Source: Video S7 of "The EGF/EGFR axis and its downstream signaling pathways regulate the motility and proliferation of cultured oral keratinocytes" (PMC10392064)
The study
The authors grow primary human oral keratinocytes, taken from the oral mucosa of patients having minor dental surgery, in serum-free and feeder-free culture. They test how growth supplements and inhibitors of signalling proteins affect cell and colony motion (measured from time-lapse images with optical-flow software as a mean motion speed) and proliferation (population doubling time).

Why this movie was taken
It is one of a set of inhibitor movies, with comparison movies of basal medium without EGF and with EGF alone. Here cells are in basal medium with 1 ng/mL EGF (epidermal growth factor) plus 200 nM U0126, which blocks MEK1/2, the kinases that activate ERK1/2. The inhibitor was added about 36 h or more before filming. Single grey-scale panel, apparently phase contrast; no fluorescent marker. The methods give a 4x objective and one image every 15 min for 24 h. No clock or scale bar is visible in the frames supplied.

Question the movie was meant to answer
How do keratinocytes given EGF move and grow over a day when MEK1/2 is inhibited?

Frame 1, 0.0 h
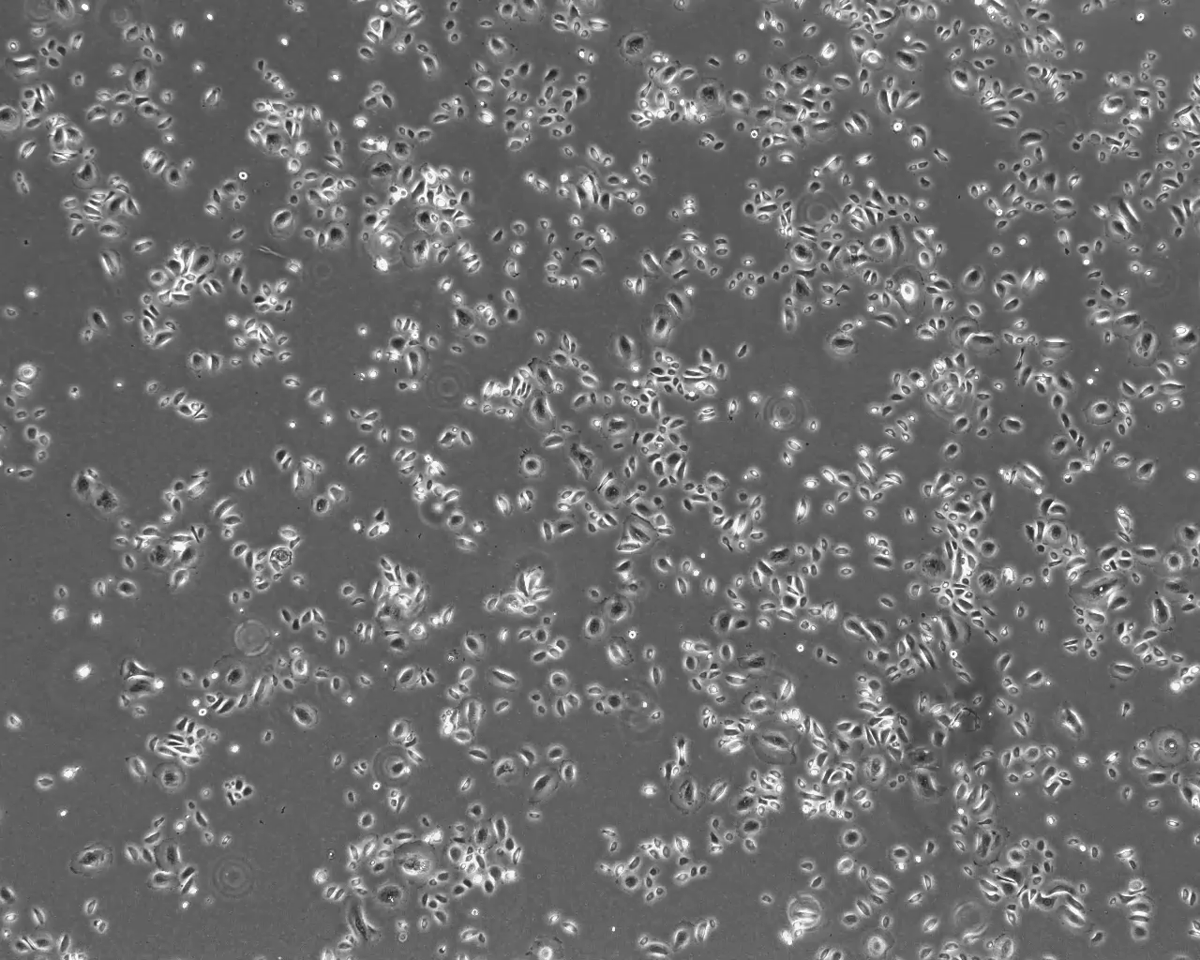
These primary oral keratinocytes are the basal-type, proliferating cells that renew the lining of the mouth, grown here without serum or feeder cells. EGF normally activates EGFR at their surface, which signals through Ras, Raf and MEK1/2 to ERK1/2, and in parallel through branches such as PI3K–Akt. In other epithelial work, ERK promotes cell-cycle entry and helps protrusions and adhesions turn over during crawling. U0126 cuts the pathway at MEK while EGFR can still feed the other branches. 200 nM is a low dose, so the block is probably partial. After 36 h or more in the drug, the cells are in an adapted state, not showing an acute response.

The culture is subconfluent, with cells in loose groups and as singles, and many group members are separated by narrow gaps instead of forming a tight sheet. Most cells are small, compact and oval to spindle-shaped, with bright phase halos that suggest thick bodies and limited spreading. A minority are very large and flat, with a thin skirt of lamella around a central body; these are probably differentiating or senescent. A few small, round, bright cells could be dividing, loosely attached or dying. Motion and growth cannot be judged from one frame.

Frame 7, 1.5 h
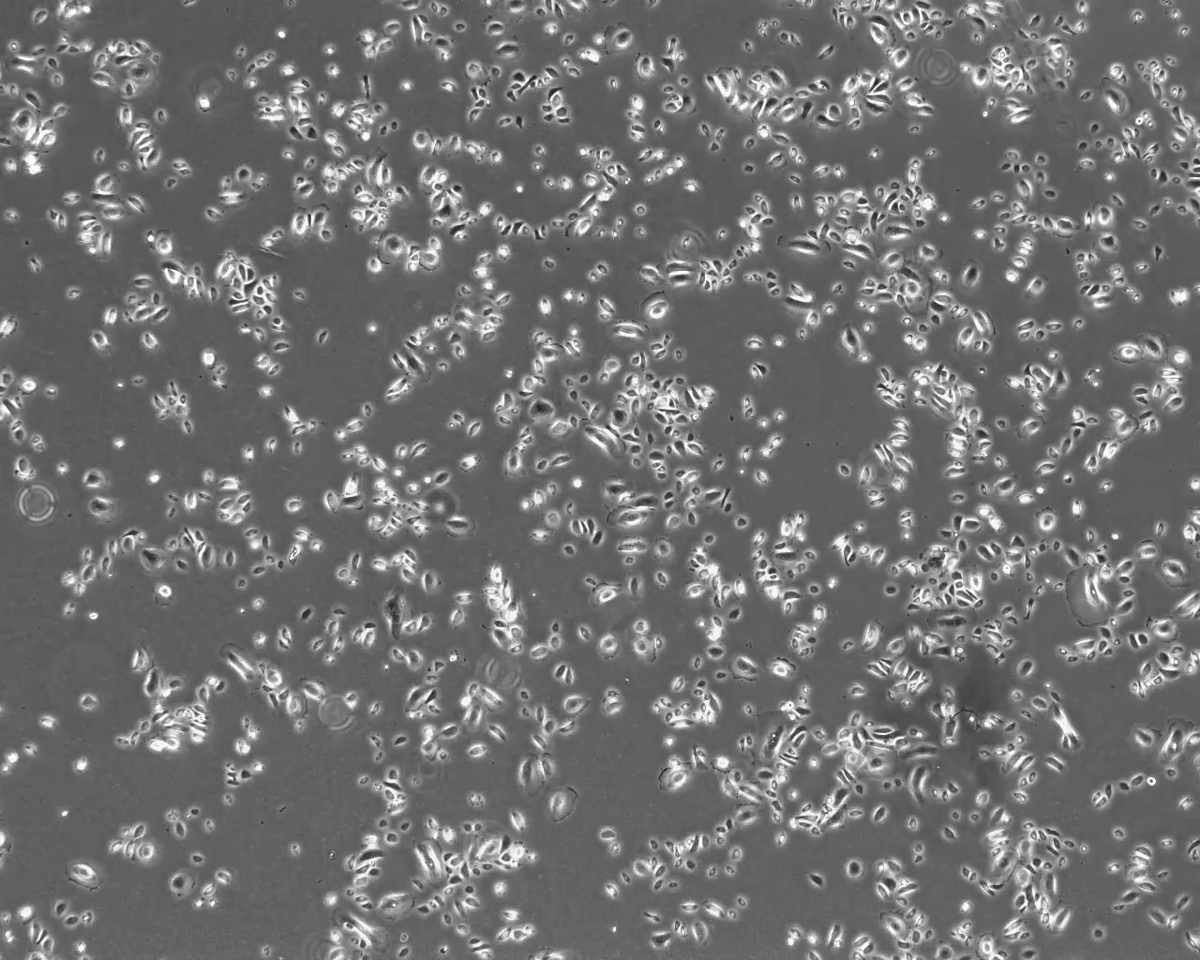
The keratinocytes are strongly motile despite MEK1/2 inhibition. A typical cell moves about a quarter to a third of a body length in 15 min and the fastest tenth more than half, in differing directions, so many cover roughly a body length in an hour. A dark smudge on the substrate stays put, so this is crawling and not stage drift. Cells keep exchanging neighbours: the loose groups partly disperse and regroup into short files and arcs, opening clear spaces beside the central group. Contacts here are evidently transient or weak enough to yield.

In many files, oval bodies lie side by side with their long axes across the file. Keratinocytes typically crawl this way, behind a broad front lamella, so these are probably cells following one another. Rac-driven actin assembly, fed by EGFR through PI3K or by adhesions, may sustain it, as may ERK activity remaining at this low dose.

Some large, flat cells also become elongated and shift position, which weakens my suggestion that they are senescent or differentiating. Cells also divide under the drug: below the clearing, a cell that starts as a small, stationary bright ring becomes a doublet at 1.0 h and then separate cells by 1.5 h, the course expected of mitotic rounding and cytokinesis. Some round bright cells are therefore mitotic, although 1.5 h is too short to judge net growth.

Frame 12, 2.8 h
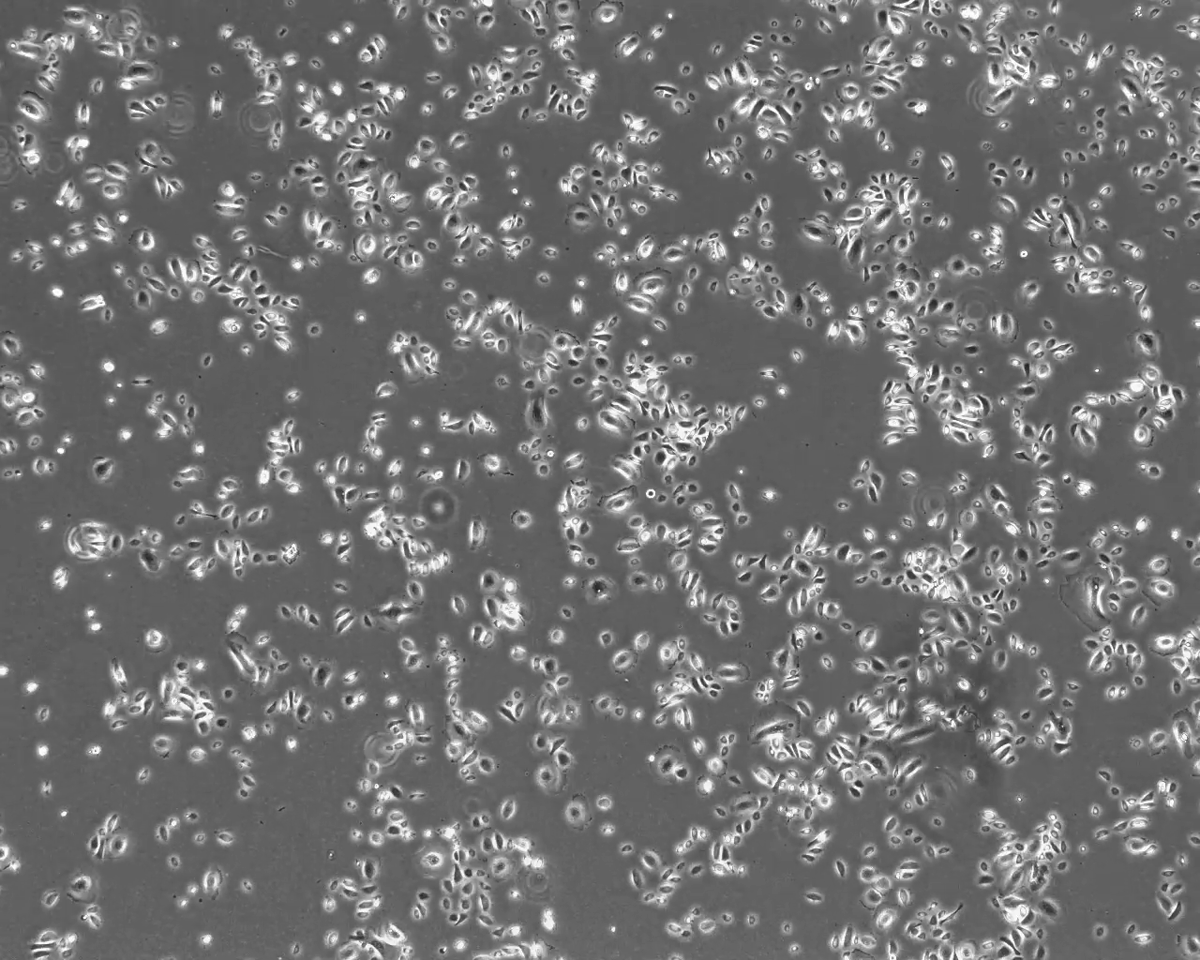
The keratinocytes keep crawling at a steady pace, and their loose groups reorganise faster than they grow or merge into sheets. In the central group, cells gather toward one flank between about 2 and 2.5 h, and by 2.8 h a short file tapers from it into open substrate. Below it, cells line up flank to flank in a curved column. Meanwhile an oblique file to its left breaks up into an arc and a separate small cluster. Gaps persist inside most groups, so crowding here probably reflects crossing paths and brief following, not stable junctions.

Motility differs between cells. Small oval cells cover most of the ground, while one dark, spread cell beside the central group lengthens but barely moves, and a very large flat cell near the field's edge stays put. Broad adhesion may hold such cells, so the link between large size and differentiation remains open.

Division continues. Toward the upper edge, above the clearing, a spread cell draws in its edges, sits as a small bright ring from 2.2 to 2.5 h and is a bright doublet by 2.8 h, so this cell gets through mitosis with MEK1/2 inhibited. Sustained crawling suggests that protrusion does not need full MEK1/2 activity, though residual ERK signalling could contribute to both behaviours.

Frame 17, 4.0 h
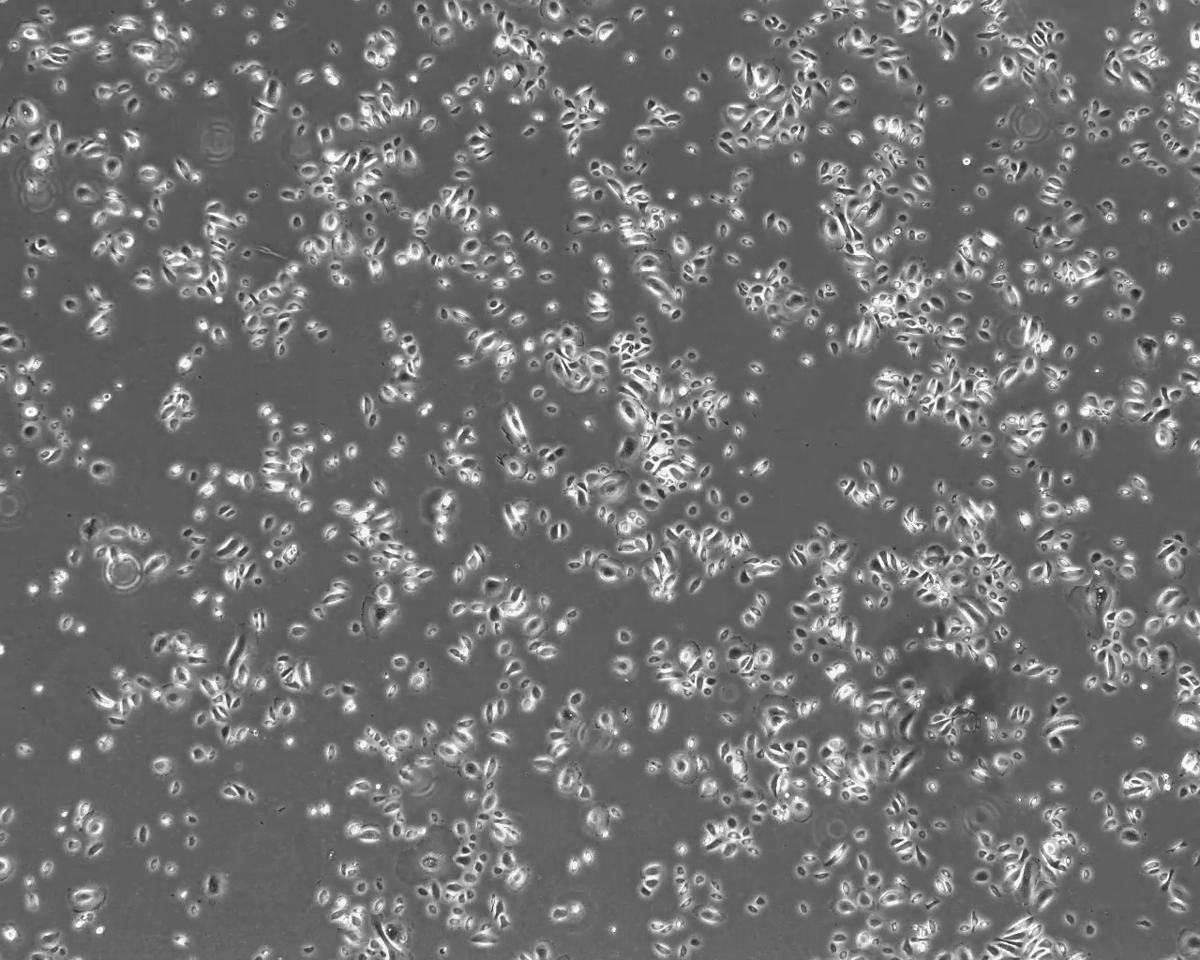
The keratinocytes keep crawling quickly, and their groups form and dissolve within about an hour, so contact here still does not commit cells to a colony. The file that tapered from the central group into open substrate thickens by 3.2 h, then draws back into a steeper column along the group's flank by 4.0 h. The clearing beside it stays mostly empty, so these cells show no sustained advance into free space. Nearby, cells collect into a whorl around a larger cell and meet the central group, while the neighbouring arc scatters. Above, broad cells line up flank to flank in a new file, probably following one another.

The dark, spread cell I described as barely moving does crawl: it narrows, gains a brighter halo and shifts slowly sideways to its long axis. That is consistent with a broad lamella leading a keratinocyte, slowed perhaps by greater adhesion.

A fairly large, elongated cell at the lower side of the central group divides. It has rounded to a bright ring by 2.8 h, holds its site to about 3.2 h, becomes a doublet by 3.5 h and leaves two spread daughters by 4.0 h. Spreading therefore does not by itself mark a cell that has left the cycle. Motion shows no clear decline.

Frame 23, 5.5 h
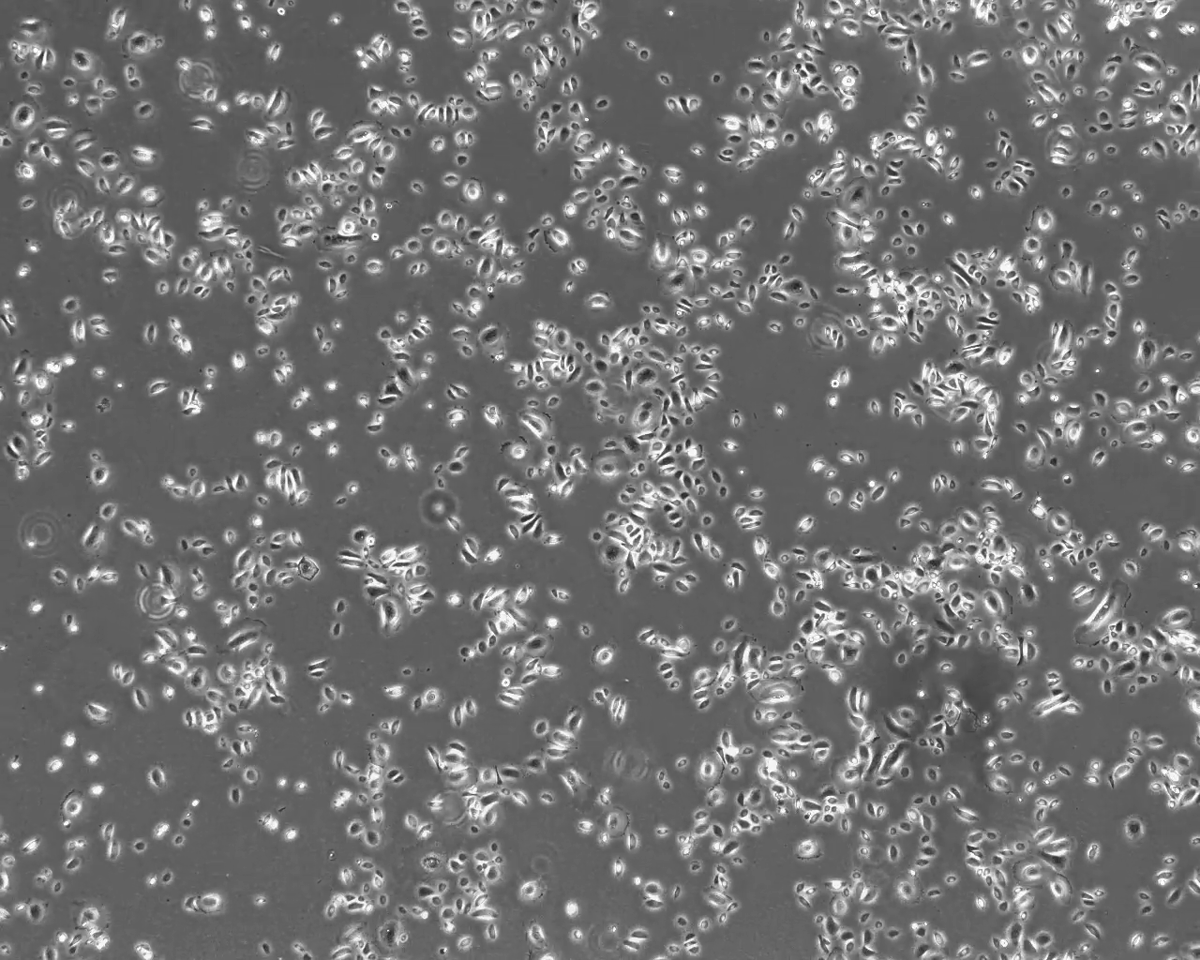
The keratinocytes keep crawling and reshuffling without visible slowing, and they enter open substrate as scattered individuals, not as an advancing sheet. The steep column in the central group loosens into a broader, gap-filled patch by 5.5 h. Across the clearing, a small cluster at the lower edge breaks into singles, while the group on the far side draws back into an arc, so the space stays largely empty. Nearby, small cells leave a whorl and string out, exposing the large flat cell they had surrounded.

Some contacts last longer. To the left of the central group, a file gathers by 4.8 h into a compact cluster that persists to 5.5 h. Above the clearing, a narrow, stretched cell pivots almost in place as its neighbours move on, perhaps because its adhesions release slowly. If MEK inhibition slows adhesion turnover, most cells are evidently not held back by it, though only the comparison movies can test this.

Near the lower edge of the field, a spread cell rounds up from 4.0 h, becomes a doublet by 4.8 h and leaves two spreading daughters by about 5.2 h. Such divisions are adding cells slowly: the count is about a tenth above that at 1.5 h.

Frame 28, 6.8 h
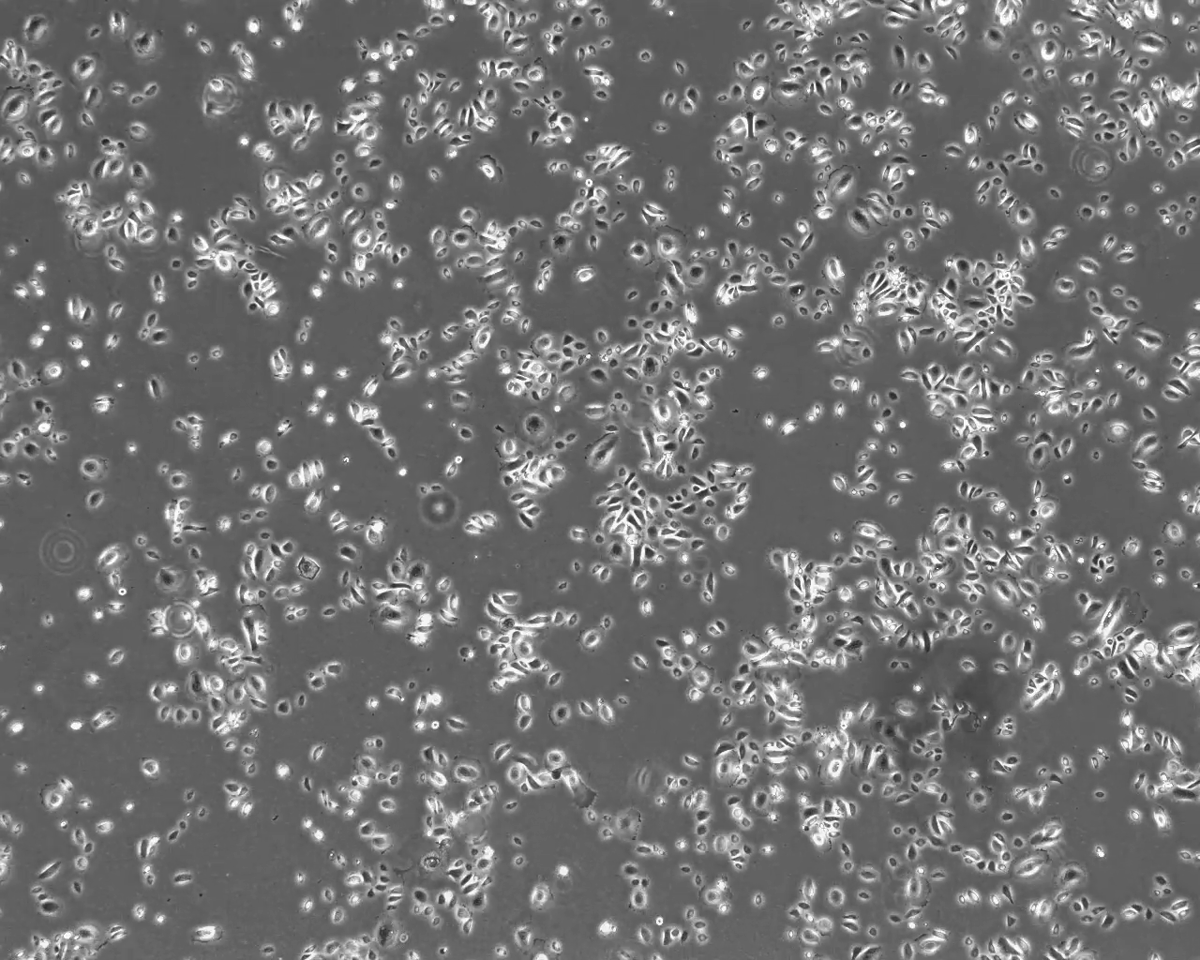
The keratinocytes still crawl without clear slowing, but two groups become denser as cells gather locally. Beside the clearing, the lower central group thickens by about 6.2 h, then extends a short lobe toward open substrate, with many cells angular and pointing in different directions by 6.8 h. Above the clearing, a loose patch condenses into two neighbouring clusters. This probably reflects crowding and brief adhesion. Elsewhere the compact cluster left of the central group, which I called longer lasting, loosens again, so persistence there was only an hour or two.

In the upper part of the clearing, a small bright cell stands still because it is dividing. It stays a compact ring from about 5.2 to 5.8 h, is a doublet at 6.0 h and is two small cells side by side by 6.8 h. Mitotic cells lose most of their spread adhesions, which explains a pause in a field where other isolated cells keep moving. Above the clearing, the narrow, pivoting cell broadens into an oval without travelling far, consistent with respreading at a held site. Cells thus keep dividing as they redistribute, although the gain over this interval alone is too small to see by eye.

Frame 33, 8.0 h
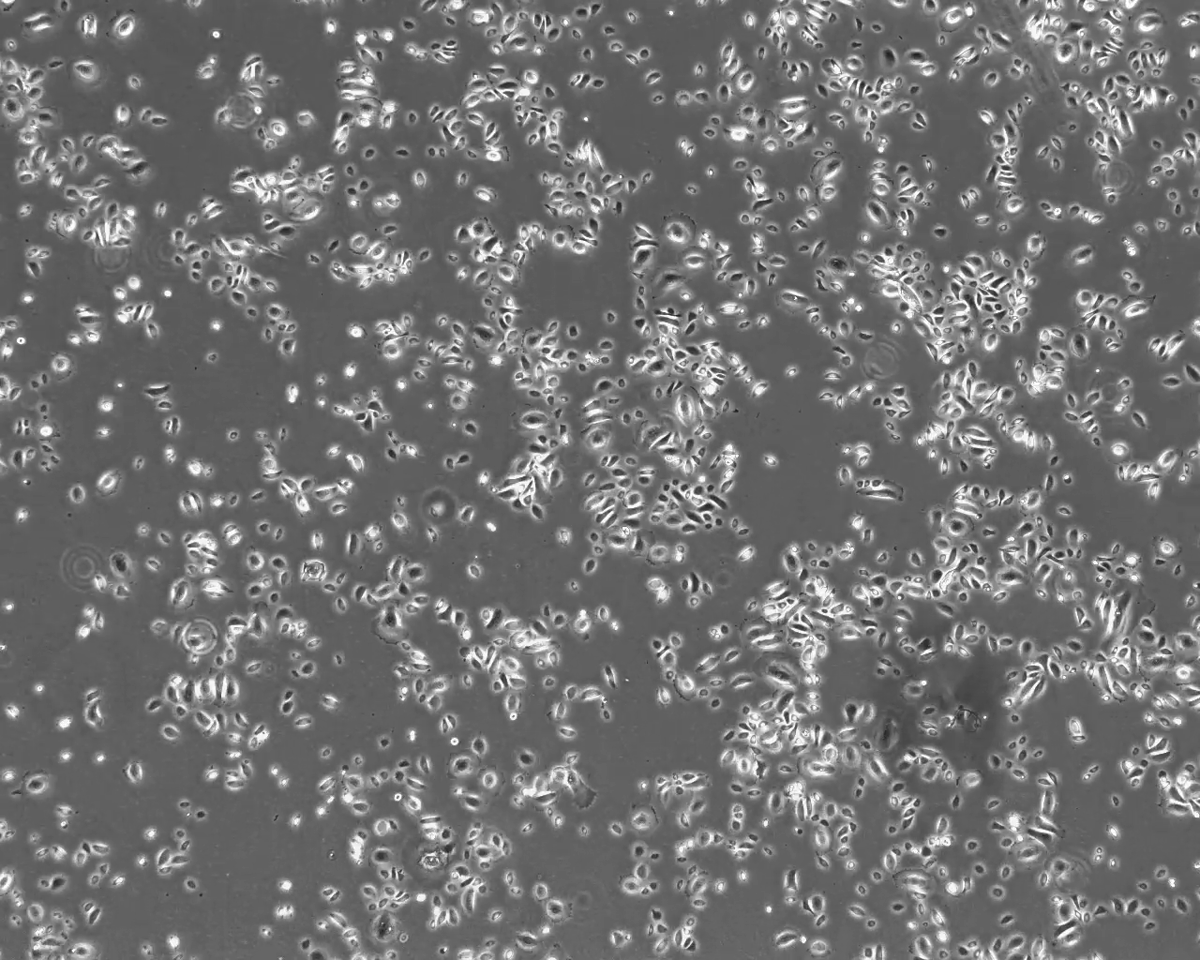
The keratinocytes continue to crawl without obvious slowing, and the denser groups noted at 6.8 h are reshaped instead of settling into colonies. In the lower central group, the angular cells swing into short, side-by-side files by 8.0 h, so that crowding was temporary. Beside the dark smudge, cells accumulate in a thick column while a gap opens on its inner side. This local exchange of crowded and empty ground fits individually driven crawling with brief alignment, probably through contact steering.

Near the field's edge, several long cells stay aligned beside a broad, thin lamella throughout the interval, although their neighbours reshuffle. This suggests stronger adhesion or mutual confinement; low speed there need not mean a motility defect. In the clearing, scattered cells briefly gather and a stretched pair emerges beneath a small cluster. The two daughters of the division there move apart by about 7.0 h, so even sisters do not stay together as the start of a colony.

Another division runs its course near the lower edge of the field: a rounded cell at 6.8–7.0 h becomes a doublet at 7.2 h and two spreading daughters by 7.8 h. Cell number is now roughly a sixth above that at 1.5 h.

